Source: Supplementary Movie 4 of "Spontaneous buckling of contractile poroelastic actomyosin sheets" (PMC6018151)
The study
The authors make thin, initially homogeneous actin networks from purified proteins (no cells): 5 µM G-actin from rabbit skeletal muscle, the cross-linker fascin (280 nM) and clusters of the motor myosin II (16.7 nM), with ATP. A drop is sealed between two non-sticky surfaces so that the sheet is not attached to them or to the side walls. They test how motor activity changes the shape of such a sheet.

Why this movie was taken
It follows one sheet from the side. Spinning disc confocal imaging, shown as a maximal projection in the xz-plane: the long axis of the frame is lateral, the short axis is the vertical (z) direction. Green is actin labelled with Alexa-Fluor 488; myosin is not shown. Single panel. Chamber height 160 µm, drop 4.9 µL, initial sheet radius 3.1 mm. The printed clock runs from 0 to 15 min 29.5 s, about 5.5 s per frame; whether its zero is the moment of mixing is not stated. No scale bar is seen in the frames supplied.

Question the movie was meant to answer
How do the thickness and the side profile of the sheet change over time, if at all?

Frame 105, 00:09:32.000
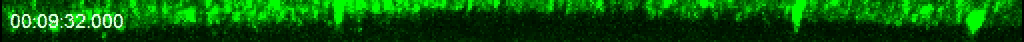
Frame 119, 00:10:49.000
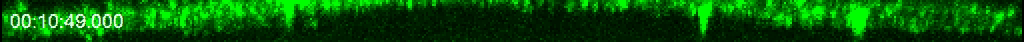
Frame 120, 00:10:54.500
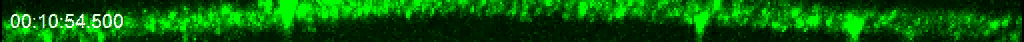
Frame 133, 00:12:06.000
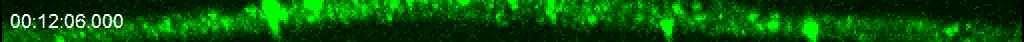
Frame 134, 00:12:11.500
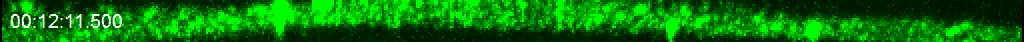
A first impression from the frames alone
Shortening rate decays roughly as one exponential, with no break when the sheet bends or when bending stalls. Frames: gaps between foci, read by hand from the contact sheets, give a rate falling from roughly 1.3% per frame near 08:30 to about 0.1% per frame at the end, halving about every one and a half to two minutes throughout. The arch grows and then stalls within this window without a visible change in the decay. Inference: one relaxation process, such as drainage against stiffening, controls in-plane shortening, and buckling neither relieves nor slows it measurably. Bending also begins about two minutes after the fastest shortening, so peak strain rate alone does not trigger it; accumulated strain, thickness or nearness to the rim may.

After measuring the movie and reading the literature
Gel shortening decays exponentially through buckling; already reported
In one movie of a free actomyosin sheet, in-plane shrinking slows along one smooth exponential curve on average before, during and after the sheet buckles, and the source paper already plots this for the same gel with the start of buckling marked on the curve.

What cannot be tested here comes first: neither the cause of the slowing nor whether buckling relieves stress can be settled from this one gel.

The sheet pulls itself together in its plane, fast at first and then ever more slowly, and partway through it arches. The first reader, using hand-read gaps between three clumps, saw one smooth decay that ignored the arching. I measured it from all the texture in the field.

The observation holds in this gel (1 of 1). From frame 82 to the end the field-average rate follows one exponential with a decay time of 148 s, half-life 103 s; richer models earn nothing. At bending onset, frame 90, the step is -0.9±1.3%, and artificial steps of 5-20% were recovered. Peak shortening was at frame 66 and curvature rises from about frame 90, so bending starts about two minutes later, as claimed.

Evidence against a clean curve: a step of about 8% near frame 121 lies on a stage shift, so a small break there is not excluded. The outer right flank does not follow one exponential, running somewhat above the fit while the arch grows and below it afterwards. There are weak late slope deviations, and the curve does not extend back to the peak.

Absence of a break at onset is weak evidence about mechanism. With an assumed wavelength, arching near onset uses far less length than in-plane shortening. Later it should matter more, yet subtracting it worsens the fit, so the estimate itself is uncertain. "Buckling neither relieves nor slows it" is therefore only a bound.

The finding is in the source paper. Supplementary Figure 6 plots the lateral velocity of this same gel with one exponential of 105 s and an arrow at buckling; caption and text place buckling 1.5 decay times after peak velocity. My rate converted to velocity gives 101-111 s. The paper reports decay time scaling with viscosity and the cube of radius, as drainage predicts. My own comparison does not reproduce a size law: Movie 7's smaller gel was slower than Movie 9's, under different conditions. Slowing compatible with an exponential appears in 3 of 5 other movies, without alternatives tested.

Exponential contraction is also known in microtubule networks and light-activated actomyosin. What is left is an explicit break test and the log strain rate in one gel, with a departure on one flank. The result is ordinary and already plotted, so I score it low.

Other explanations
1. Motor decline or ATP loss: also gives exponential slowing. Against: the paper's viscosity dependence of tau. Not tested here. About 0.1.
2. Size-independent visco-elastic relaxation: against, the paper's scaling; for, my cross-movie taus do not rise with size (confounded). About 0.08.
3. Strain stiffening, so that log rate rather than length is exponential: for, BIC 22.8 against 91.7 in Movie 4 (1 gel); against, Movie 9 edge velocity is nearer exponential than its log rate (relative residual 0.030 against 0.048), and Movie 7 and 3 lean slightly the other way (0.043 against 0.062; 0.037 against 0.043), on different frame counts. Undecided. About 0.07 as main cause.
4. Artefact of stage shifts, drift or clipping: the in-frame gradient is insensitive to drift, jump pairs were removed, injected steps recovered. Rejected for the main trend, likely for the f121 step.
5. Foreshortening of the tilting right flank: plausible for the local departure, about 0.4; new material entering the window or sideways motion under the projection are alternatives.

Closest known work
Nearest: PMC6018151 (source, opened): same gel, same exponential decay through buckling, same poroelastic reading. Left as new: only an explicit break test and the interior log strain rate, both from one gel.
PMC4764591 (Foster 2015, opened): microtubule networks contract by one exponential and size scaling separates mechanisms; different filament, poroelastic scaling rejected, no buckling in the passages read.
PMC5067607 (2016, opened): light-activated actomyosin gels with long-time exponential decay of L(t), tau_c about 12 min; flat pattern, no buckling passage returned.
PMC3388086 (2012, opened): actin/fascin/myosin contraction velocity about -1%/s; no exponential analysis in the passages read.

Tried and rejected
Power-law, stretched, two-phase, exponential-plus-constant and broken-exponential models (no gain). A free break search landed at f139 with chi2/n 1.14 against 1.19, a small gain. Step tests at f90, 97, 121, 134, 142. Foreshortening correction made the fit worse. Automatic focus tracking jumped at f124-127, so whole-field correlation was preferred. Movie 10 outline not trusted. Not run: size series, ATP addition, viscosity change (need new experiments); timing of buckling in other movies.

